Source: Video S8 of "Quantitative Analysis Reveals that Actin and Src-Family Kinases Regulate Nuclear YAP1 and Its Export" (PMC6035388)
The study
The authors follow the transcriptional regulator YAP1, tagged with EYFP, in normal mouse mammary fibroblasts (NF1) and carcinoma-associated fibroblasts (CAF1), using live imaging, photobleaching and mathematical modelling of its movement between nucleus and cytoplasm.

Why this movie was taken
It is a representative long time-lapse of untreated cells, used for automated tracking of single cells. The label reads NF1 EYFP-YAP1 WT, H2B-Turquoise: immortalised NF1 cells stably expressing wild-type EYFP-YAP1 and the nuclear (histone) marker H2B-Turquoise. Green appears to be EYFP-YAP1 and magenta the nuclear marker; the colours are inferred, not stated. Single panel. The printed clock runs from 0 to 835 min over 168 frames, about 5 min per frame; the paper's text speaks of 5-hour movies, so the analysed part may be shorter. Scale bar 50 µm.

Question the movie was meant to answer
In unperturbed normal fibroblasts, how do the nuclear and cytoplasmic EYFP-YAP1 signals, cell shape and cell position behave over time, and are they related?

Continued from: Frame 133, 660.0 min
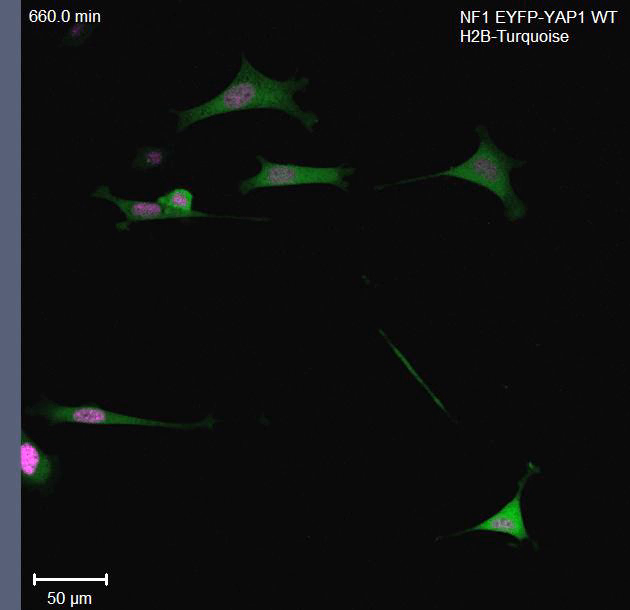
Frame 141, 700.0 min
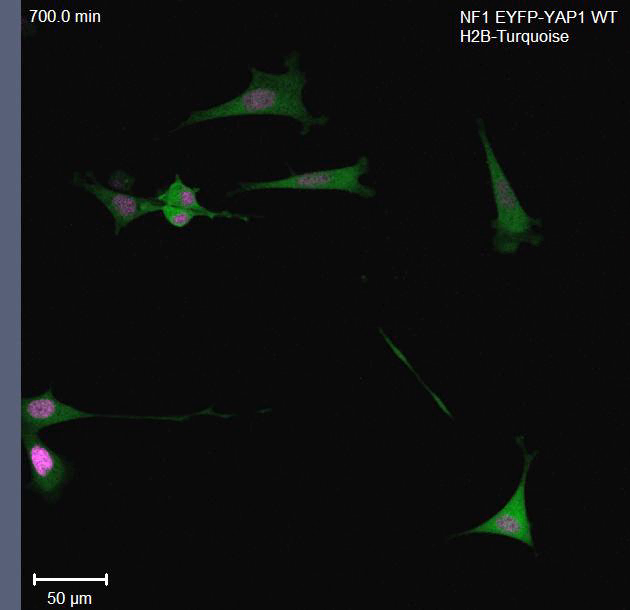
The right-hand fibroblast breaks a tug-of-war and turns. Its long tail, intact at 675 min, is gone by 680 min; the body narrows into a spindle across that axis, then spreads a ruffled front from its existing lower arm by 695 min. Rear release again appears to bias which front wins.

The rounded cell probably did divide: by 690 min a second H2B nucleus appears in its own body, on the opposite side of the neighbour's tail. This favours two surviving daughters over temporary rounding of one cell, although a hidden cell rising into focus remains possible.

The lower-left fibroblast's nucleus advances about 33 µm while its tail tip holds, now nearly 160 µm behind, and the body meets the returning bright-H2B cell by about 695 min. The central fibroblast also becomes front-heavy, drawing out a thin tail.

In the lower-right cell, EYFP-YAP1 reaches its most cytoplasmic state at 670–675 min, with a ratio near 0.7 and a visibly dark nucleus, then recovers slowly to about 0.85 by 700 min. H2B stays steady and sharp, so defocus is an unlikely cause. EYFP-YAP1 stays bright in the compact pair, as thickness predicts, and shows no clear nuclear shift in the migrating cells.

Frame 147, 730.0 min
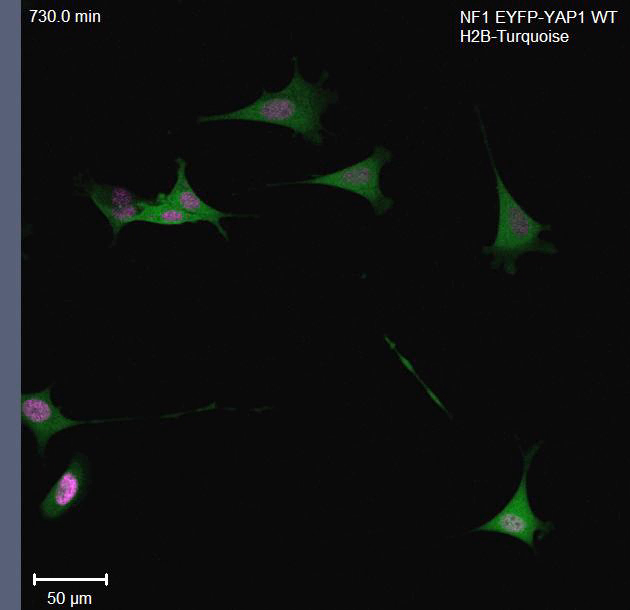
The lower-left pair breaks its contact by pulling apart. As the bright-H2B cell crawls away, its nucleus is drawn to a point toward the neighbour until about 720 min, then becomes a smooth oval as the neck thins. The link is gone by 730 min, the nucleus about 25 µm away, so the neck probably transmitted tension to the nucleus.

The compact pair respreads, mostly by 715 min, its nuclei broadening as the bodies flatten; this supports surviving daughters. A faint loosely attached cell beside them moves against the triangular cell, leaving two overlapping H2B bodies there, more likely stacking than fusion.

The central and right-hand fibroblasts advance steadily, their nuclei travelling about 30 and 21 µm behind widening fronts while held tails thin.

The nearly stationary lower-right cell imports or retains more EYFP-YAP1 in its nucleus: the nuclear-to-perinuclear ratio climbs from about 0.85 to 1.15, and dark spots, probably nucleoli, stand out. Its outline, total EYFP and H2B stay nearly constant while the nuclear signal rises by about a fifth, so this is redistribution rather than thinning or a focus change. The other migrating cells show no clear nuclear shift.

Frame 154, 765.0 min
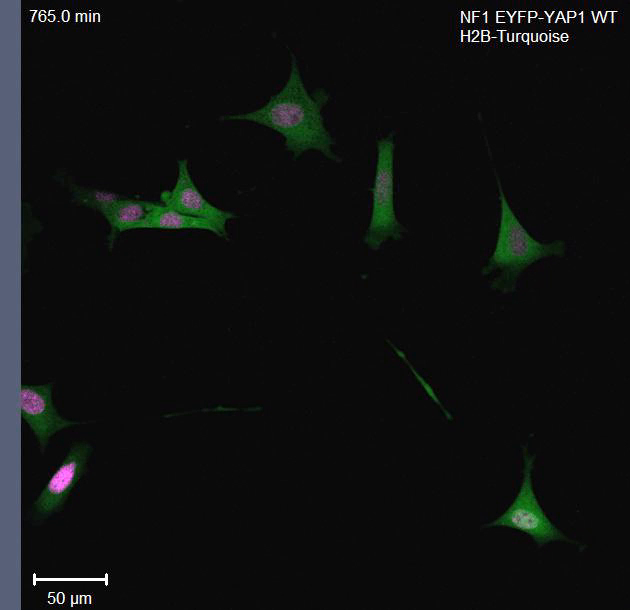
The central fibroblast switches axis when its rear lets go. Its long tail is gone between 730 and 735 min, and by 740 min the cell lies at right angles as a spindle, drawn out between its two existing front corners to about 75 µm. Its nucleus narrows along the new axis, probably squeezed and aligned by the cytoskeleton. EYFP-YAP1 shows no clear nuclear shift during this deformation.

The lower-left fibroblast instead loses its tail by breakage: the neck thins and parts by about 750 min, stranding roughly 65 µm of EYFP-YAP1-containing cytoplasm without visible H2B, probably a third anucleate fragment.

The overlapping H2B bodies beside the compact pair move from about 10 to 20 µm apart, supporting stacked cells rather than fusion. A dark cleft also separates the pair's cytoplasm.

The lower-right cell keeps loading EYFP-YAP1 into its nucleus, the ratio rising from about 1.15 to 1.4 while its spread area and H2B barely change. Reduced export, faster import or stronger nuclear binding, for example to TEAD, could each produce this; the movie does not separate them.

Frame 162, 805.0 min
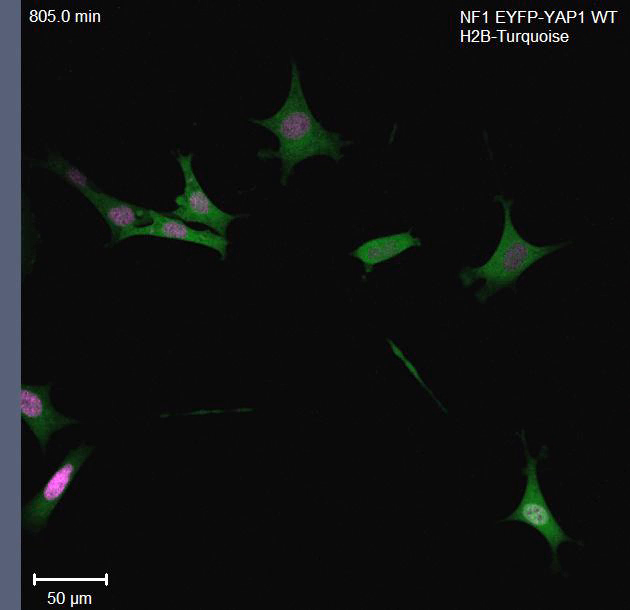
The central fibroblast rebuilds a front-rear axis, then loses its rear and turns sideways again. Between 770 and 790 min its upper end tapers into a tail while the lower end widens, and the nucleus advances only about 15 µm. By 795 min the tail has gone, leaving a small strip at its old tip, and the nucleus has jumped nearly 30 µm. Adhesion at the tip probably outlasted the tail, letting stored tension pull the body forward. EYFP-YAP1 brightens in the compacted cell, as thickness predicts, and its nucleus stands out little.

The right-hand fibroblast's tail breaks over the same 10 minutes, also leaving a remnant, but its nucleus barely moves, so that tail probably carried little load.

The overlapping H2B bodies at upper left move from about 20 to 40 µm apart as the faint cell crawls away, further favouring stacking, and the compact pair's cleft widens.

The lower-right cell reaches its most nuclear state, with a ratio of about 1.7 by 780–800 min and roughly a third of its EYFP-YAP1 in the nucleus, about twice the share at 670 min. It narrows only slightly and extends a new process meanwhile, so this rise does not simply follow its shape. I see no clear nuclear shift elsewhere.

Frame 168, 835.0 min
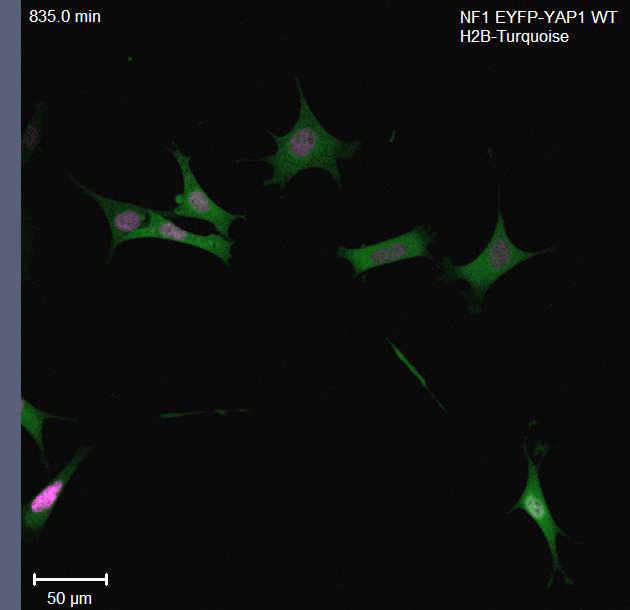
The central fibroblast re-anchors along its new sideways axis, spreading from about 48 to 66 µm with ruffled ends on both sides, so neither end yet acts as a clear rear. Its nucleus elongates with the body and again darkens in EYFP-YAP1 after the recoil: the nuclear-to-perinuclear ratio falls from about 0.95 at 800–805 min to 0.8 by 815–835 min, the nuclear signal dropping by nearly a third while H2B does not. The cytoplasm dims less, so thinning alone does not explain this. The right-hand cell's nucleus advances about 12 µm toward it, bringing their fronts close.

The faint upper-left cell crawls steadily away, stretching its link with the triangular cell to a thread that is gone by 835 min; their nuclei move from about 41 to 88 µm apart, confirming separate cells. The third anucleate fragment thins in the middle and is probably breaking up.

The lower-right cell narrows and lengthens, its nucleus slimming, while its nuclear EYFP-YAP1 enrichment holds near 1.6, so that state outlasts the change in shape.

Over the whole movie, stretching and crawling alone bring little nuclear YAP1 change. Abrupt collapses are repeatedly followed within half an hour by a transient fall in the nuclear-to-cytoplasmic ratio, and one cell slowly accumulates nuclear YAP1.

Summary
These sparse fibroblasts move by building traction against their own adhesions and then releasing it, like other fibroblasts, which migrate discontinuously with abrupt rear retractions (PMC10881163). Fronts spread while rear adhesions hold, so tails lengthen, sometimes beyond 150 µm. A tail then retracts, often within five minutes, or breaks. Actomyosin contraction probably drives the recoil. Release often coincides with turning, as in the upper central (190–195 min), right-hand (675–695 min) and central cells (730–740 and 790–795 min). Broken tails leave pieces without visible H2B (about 125, 285 and 750 min). The cell that entered at the top, later the central cell, collapsed and respread several times (295–320, 495–545 and 575–630 min). Two joined pairs parted with recoil (350–360 and 655–660 min); the second probably followed a division around 515 min.

From other work, YAP1 shuttles continually between nucleus and cytoplasm, and spreading and tension generally favour the nucleus. Here most cells keep a nuclear-to-perinuclear EYFP-YAP1 ratio of roughly 0.7–1.3. It tends to fall when the cytoplasm brightens in a compacting cell and rise on spreading, partly through thickness.

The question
The movie answers this partly. Shape and position change together: cells alternate between stretched, compact and fanned forms as their nuclei advance in steps. The YAP1 balance mostly drifts slowly and does not follow crawling, contact or nuclear bending. Abrupt collapse is the exception: within about 10–30 min the nucleus darkens, to a ratio of about 0.6–0.8, then usually recovers over one to two hours (300–360, 450–585, 580–640, 650–715 min; a further fall after 795 min has not recovered by the end). The lower-right cell also moves the other way without a matching shape change, from about 0.7 at 670 min to 1.7 at 785 min, its nuclear share of EYFP-YAP1 rising from about 17 to 33%. EYFP is readable separately from H2B, although spill from H2B inflates ratios, most in the brightest nucleus; changes at steady H2B are firmer than absolute values.

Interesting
1. Nuclear YAP1 dips after collapse. Nuclear signal falls or lags while H2B holds or brightens, and the dip can follow the shape change by 10 min or more, favouring net export after loss of tension; thickness and focus also contribute. Z-stacks normalised to an inert fluorescent protein, laser cutting of tails and an export inhibitor would test this.

2. The lower-right cell's nuclear YAP1 rise occurs at nearly constant area, total EYFP and H2B up to about 765 min, so redistribution is well supported but its cause is not. Altered LATS signalling, import, export or TEAD binding, perhaps linked to cell-cycle stage, could explain it. Photobleaching, a TEAD-binding mutant and a cell-cycle reporter would separate these. In epithelial cells YAP localisation can invert within 120 min (PMC7486942), so the speed is plausible.

3. Opposing traction probably breaks the links between paired cells. The recoil makes tension likely; the first pair was probably sisters, but its division was not seen, and abscission could have weakened either link. Mechanical rupture of the bridge has been proposed for migrating fibroblasts (PMC9730121). Midbody and ESCRT-III markers, laser cutting and low-dose myosin inhibition would test this.

